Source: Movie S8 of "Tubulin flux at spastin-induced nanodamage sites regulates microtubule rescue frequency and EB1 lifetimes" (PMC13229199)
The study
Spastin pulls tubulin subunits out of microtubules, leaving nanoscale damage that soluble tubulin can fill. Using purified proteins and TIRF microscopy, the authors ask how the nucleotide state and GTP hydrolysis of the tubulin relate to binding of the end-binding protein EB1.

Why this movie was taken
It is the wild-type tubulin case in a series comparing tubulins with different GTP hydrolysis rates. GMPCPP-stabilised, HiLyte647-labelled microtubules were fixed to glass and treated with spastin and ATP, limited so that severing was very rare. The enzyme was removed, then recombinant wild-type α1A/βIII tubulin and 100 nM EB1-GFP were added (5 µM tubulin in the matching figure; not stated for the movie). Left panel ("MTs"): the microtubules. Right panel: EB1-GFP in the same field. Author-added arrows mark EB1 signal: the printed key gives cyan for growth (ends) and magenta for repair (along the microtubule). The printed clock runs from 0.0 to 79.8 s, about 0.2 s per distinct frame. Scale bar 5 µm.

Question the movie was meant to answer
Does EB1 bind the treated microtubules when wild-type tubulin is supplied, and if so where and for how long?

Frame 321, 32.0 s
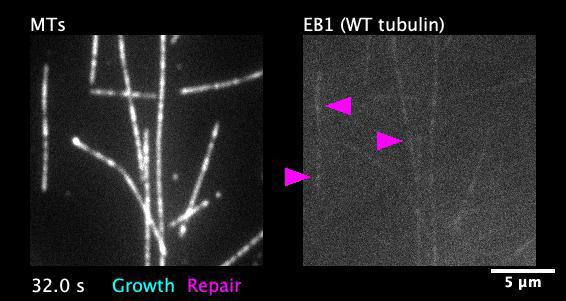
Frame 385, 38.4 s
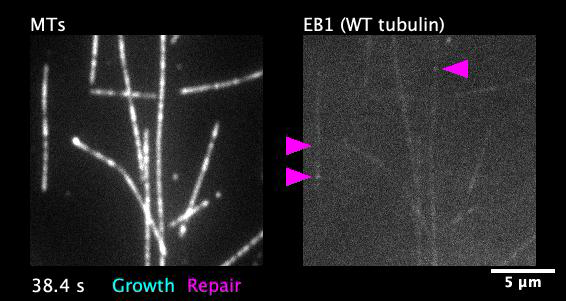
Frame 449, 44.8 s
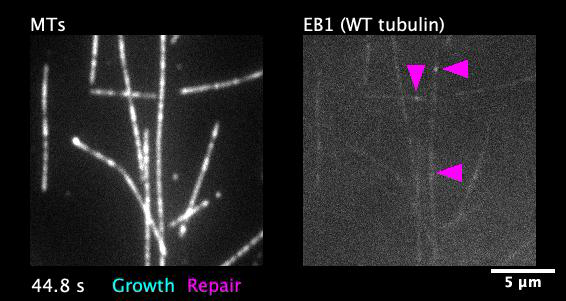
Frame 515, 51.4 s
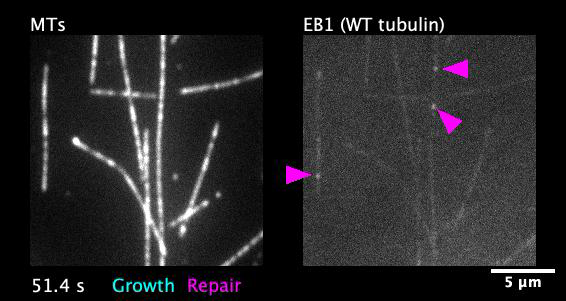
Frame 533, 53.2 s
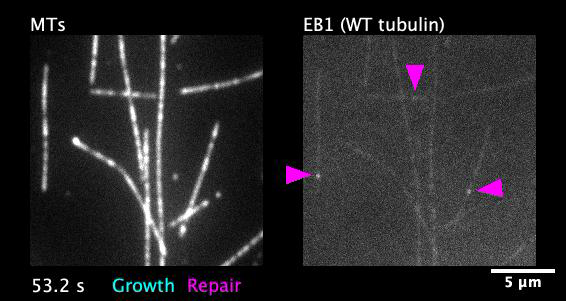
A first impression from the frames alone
A site goes silent for about 7 s after more than 30 s of nearly continuous EB1 binding, then resumes at the same point. Seen: EB1 fills this site from 32 to 65 s with short dips, is absent until 72.4 s, and returns within about 0.1 µm of the old position by eye. It is the longest run in the movie. Known: EB1 exchange at microtubule ends is sub-second in other work (PMC6398475), so a 7 s gap should not be ordinary exchange at a fully receptive patch. Inference: the long run plus clean loss and return suggests two states of the site, such as filled then matured then refilled, rather than one slow patch. Slow hydrolysis between GMPCPP neighbours could still explain the first run.

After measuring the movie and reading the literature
A repair site empties, then lights up again
One damaged spot on a microtubule held the marker protein EB1 for about 33 seconds, lost it for about 7 seconds, then regained it at the same place, and 4 of the 12 strong spots measured in this film show such a loss and return.

Spastin leaves small holes in microtubules. The source paper argues that EB1 marks the GTP-tubulin that fills them until it hydrolyses its GTP. Two things cannot be settled here: the incoming tubulin is invisible, so refilling is never seen, and the non-hydrolysing E254A movie does not give a clean contrast (2 of 11 sites with long gaps against 6 of 12 for wild type, p=0.19).

The observation is confirmed for this one site. It is dark for about 31 s, carries EB1 from 31.8 to 65.0 s, is at baseline until about 72 s and lit again to the end. After drift correction the late run and the return lie about 15 nm apart. Focus and illumination are steady. The loss is a slow fade, not a clean drop, and the centre moves about 40 nm during the run, so neighbouring holes remain possible.

The interpretation is partly supported. The reader proposed fitting dark times at this site. Of 30 dark runs, 29 last five sampled frames or fewer and one lasts 22; one rate gives that with p=7e-5. Ordinary EB1 exchange, sub-second at growing ends in other work, is therefore not enough: the site stopped being receptive. That is one gap at one site. It needs only a patch that is present or absent, which the published model already has; an extra 'matured' state is untested.

Loss and return is not confined to this site. Automatic detection gave 6 of 12 strong sites in this movie with a return after at least 7 s; two fail a check of position or darkness, leaving 4 of 12, one of them with an arrow over one episode. Events reuse positions more than chance, 22 of 68 against 8.7 expected, and 20 of 64 without the focal site. E254D gave 6 of 27 sites and E254A 2 of 11, not position-checked. The longer gaps in this movie fit one exponential with mean 13.4 s, with weak power (43%), while those in the E254D movie do not (p=0.002).

The paper's wild-type kymograph (Fig. 4B) pictures EB1 coming back to a position, and its lifetime plot reaches about 63 s. Fig. 3 and SI Fig. S4 add nothing on gaps. In the text and Methods I read, gaps, reuse and the counting of returns are not described.

My reading is repeated episodes of tubulin uptake at a lasting hole, about 55% likely, with close neighbouring holes and loosely bound tubulin as the main rivals. Labelled tubulin imaged with EB1 would decide. This is a modest extension of the published model.

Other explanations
1. Two or more holes closer than the resolution limit, acting in turn: about 20%. For: the centre moves ~40 nm during the run, and the upper site on this microtubule includes an episode about 3 px away. Against: last part of the run and the return agree to ~15 nm; the paper thinks close sites infrequent.
2. Loosely held tubulin leaves and is replaced without hydrolysis: about 15%. For: 2 of 11 E254A sites, both dim, lose and regain EB1. Against: bright E254A islands stay lit. Not separable here.
3. EB1 reads exposed protofilament edges whose shape changes: about 8%. For: PMC6742484 shows preference for disrupted GMPCPP structures. Against: in the source paper EB1 does not rise on damaged GDP lattices given GDP-tubulin; that was a different lattice.
4. Ordinary EB1 exchange or blinking on an unchanged patch: under 1%.
5. Focus, light or drift: under 1%.

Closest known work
Nearest: PMC13229199 (source, opened). Same: same assay and model, EB1 lost as wild-type tubulin hydrolyses, returns visible in Fig. 4B. Left as new: the gap length at one site, its separation from EB1 exchange, and the statistical reuse of positions in this one movie.
PMC6398475 (opened, passages): EB1/EB3 exchange sub-second at growing ends, several cycles within the life of a binding site; not lattice damage and no site loss and return.
PMC6742484 (opened, passages): EB1 dwell mostly 10-25 ms, binds disrupted lattices; no seconds-long episodes at one site.
PMC7280784 (opened, passages): tubulin incorporation and partial repair at damaged lattice with CLASP; no repeated EB episodes.
PMC7018511, PMC13159159 (search listing only, not opened): slow hydrolysis extends EB-binding caps; tubulin loss balanced by incorporation.

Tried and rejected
Site by site check (drift correction by my arithmetic, 62.5 nm/px). Kept: far-left lower (15 nm, gap 2.0±1.5 grey levels above base), far-left upper (about 35 nm, 13 s gap at -0.4±1.4), horizontal MT5 (about 34 nm after 32 s, 24% hidden by an arrow; and 34 nm after 10 s), MT3 (10 nm from its first episode but about 85 nm from its second, which is 30% hidden by an arrow). Dropped: MT2 (about 93 nm apart) and MT6 (not dark in two gaps, 7±2; third return fits poorly and lies about 1 px or more away, near the end).
Withdrawn from my first version: the claim that the reader's refutation test was met; at the site itself that test favours two dark classes. Also withdrawn: a trend across tubulins as support for hydrolysis.
Discarded: first detector, far too permissive (89 sites, 81 'recurrent'); first clustering test, inflated by crossings; pair test of a check, partly circular; EB1 copy number from variance, 2-6 and unstable. Left panel is a still image, so change in the microtubule cannot be tested.

